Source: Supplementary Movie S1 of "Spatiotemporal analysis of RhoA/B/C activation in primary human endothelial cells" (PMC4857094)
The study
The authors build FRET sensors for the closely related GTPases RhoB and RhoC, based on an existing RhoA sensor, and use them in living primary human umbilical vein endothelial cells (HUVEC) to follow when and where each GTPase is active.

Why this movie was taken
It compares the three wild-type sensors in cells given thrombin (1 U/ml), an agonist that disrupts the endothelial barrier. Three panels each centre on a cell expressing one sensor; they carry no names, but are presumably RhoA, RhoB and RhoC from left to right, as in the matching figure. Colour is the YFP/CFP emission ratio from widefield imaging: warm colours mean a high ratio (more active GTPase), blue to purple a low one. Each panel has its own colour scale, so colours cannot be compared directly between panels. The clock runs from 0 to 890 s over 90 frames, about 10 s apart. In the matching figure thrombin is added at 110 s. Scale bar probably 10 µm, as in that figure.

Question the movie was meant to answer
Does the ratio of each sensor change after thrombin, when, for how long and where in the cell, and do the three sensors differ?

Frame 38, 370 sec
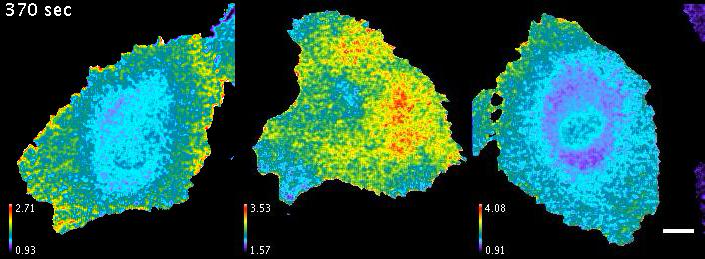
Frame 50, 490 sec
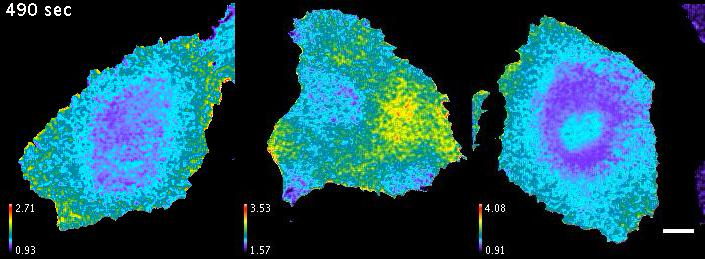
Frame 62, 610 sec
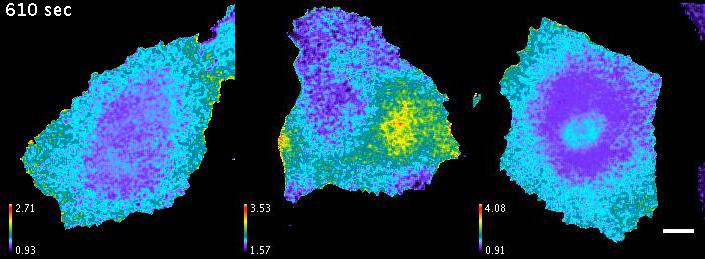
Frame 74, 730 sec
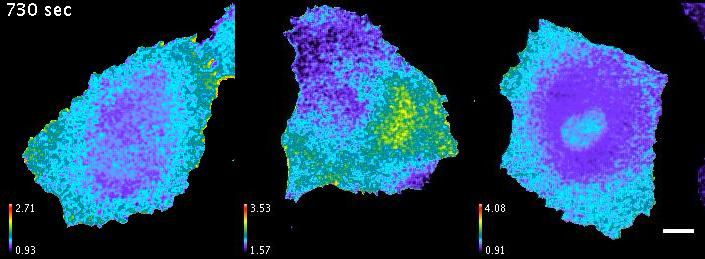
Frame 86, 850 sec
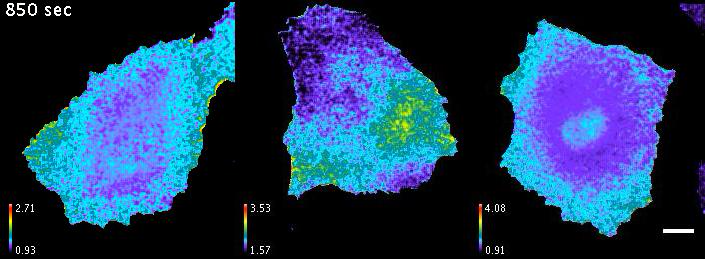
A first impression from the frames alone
A compact inner RhoB zone stays active after most of the cell has returned toward rest. Seen: from about 300-370 s one zone well inside the margin stands out. It is still clearly raised at 890 s, while the central area and upper lobe fall to the low end of the scale. The presumed RhoA and RhoC cells instead end with their interiors lowest. In the close-ups the zone seems to overlap only partly with the nearby resting patch and to lie further toward the pointed corner, so it may not be the same compartment simply lit up again. Known: RhoB is partly endosomal, unlike RhoA and RhoC. Inference: it could be a slowly inactivated endomembrane pool (activated RhoB internalised after thrombin), a locally retained GEF, or a region out of GAP reach. A thickened cell body or a CFP/YFP background offset could also contribute. One cell only.

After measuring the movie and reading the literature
RhoB stays active longest in one inner zone
In the one RhoB cell shown, thrombin switches this signalling protein on throughout the cell, and the activity then shrinks to one inner region and the corner beside it, which stay partly on to the end of the movie; the paper already describes this shrinking into inner regions.

Thrombin switches RhoB on across the cell within a minute, most strongly along the margin. The first reader noticed that the activity then fades unevenly. I recovered ratios from the colour bar. One region between the low centre and the pointed corner falls from 3.12 at 220 s to 2.46 at 890 s, keeping 53% of its peak rise. The whole cell keeps 27%, the centre 17% and the upper lobe 1%. The region is above the rest of the cell in 60 of 60 frames from 300 s and the highest of 287 equal discs in 57 of 60. It stays in place. The observation is confirmed in 1 of 1 RhoB cell.

Several measurements narrow it. The zone is not an island: the corner beside it is nearly as high and rose about as much, with a shallow dip between. Strong retention is not special to RhoB: the best spot in the RhoA cell keeps 58% and in the RhoC cell 45%. Those spots lie near the margin, whereas the RhoB spot lies deep inside. Inner position is therefore the real difference, with one cell per sensor.

The cell also had two resting patches of near-equal ratio. The upper one ends near baseline, with a faint ridge left nearby; the lower one adjoins the late zone and stays high. A fixed thickness or background effect does not easily explain that. But over half of baseline pixels lie at the colour floor and raw channels are unavailable, so thickening during contraction remains possible.

The cause is untested. A sector with lasting GEF supply or poor GAP access fits slightly best. A slow endosomal pool is close behind: RhoB sits on vesicles, and RhoB-CFP puncta gather in the cell interior. No other movie shows thrombin. Under nocodazole, 2 of 2 RhoB cells start in an inner field that later moves to the edge, and one RhoA cell shows an inner band too.

The paper already reports the event. Its text says RhoB activity 'condensed into intracellular regions of activity' before declining, unlike RhoA/C. Fig. 4a shows this cell at 890 s, and Fig. 4d plots the corner and the zone's inner side, both still raised, the corner more so in fold terms. The authors also propose vesicular localization and local GEFs. What remains is a small quantitative addition: how much is kept, and that the zone is fixed. Interest is low.

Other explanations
The four explanations here are meant as exclusive and add to 100% with the best one.
1. Slowly inactivated endosomal/endomembrane RhoB pool (about 30%). For: RhoB sensor is on vesicles; RhoB-CFP puncta gather in clusters in the interior; the paper itself favours vesicular localization. Against: the zone is smooth with no resolved puncta (widefield would blur them), and the corner is retained as well.
2. Thickness, background or sensor-amount effect on the ratio (about 20%). For: widefield, two cameras, raw channels unseen; the zone is in the cell body. Against: a fixed optical offset should give a fixed pattern, but the zone is below the corner at 150 s (2.80 against 3.28) and above it later; baseline and late maps do not correlate (-0.02 at 850 s, weakened by clipping). Thickening that grows with contraction is not excluded.
3. Bleaching, drift or noise (under 5%). The zone is stationary while neighbours fall differently.
Side question, same resting compartment lit again: not decided. The lower resting patch and late zone adjoin (centroids 20 px apart, IoU 0.10), and that patch itself stays high (2.39).

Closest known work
PMC4857094 (opened): nearest; the same event in the same cell, described and plotted. Left over: only the numbers for location and persistence in this cell.
PMC8445605 (passages opened): endothelial cells, thrombin 1 U/ml, pooled endogenous Rho at the basal membrane by TIRF; global rise, back to base in about 6 min, local rises before contraction. Differs: not RhoB-specific, membrane only.
PMC12152665 (passages opened): the GEF Solo regulates endosomal RhoB in epithelial and breast cancer cells; no thrombin and no live RhoB sensor in the passages read.
PMC6646525 (passages opened): review of Rho GTPases active on endomembranes; no thrombin-RhoB sensor result in the passages read.
PMC3818223 (abstract opening only, not opened): RhoA and RhoC sensors differ in kinetics away from the edge.

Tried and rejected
Zone as noise: rejected. Fixed ratio offset: disfavoured, test weakened by clipping. Zone as the only retained place: rejected. High retention as a RhoB property: rejected, the best RhoA disc keeps as much. Inner zones as exclusive to RhoB: not supported under nocodazole. Upper resting patch as fully recovered: softened, a faint ridge of 2.03 remains nearby. Moving zone, as in nocodazole: rejected here. Scale bar measurement failed, so sizes are in pixels.

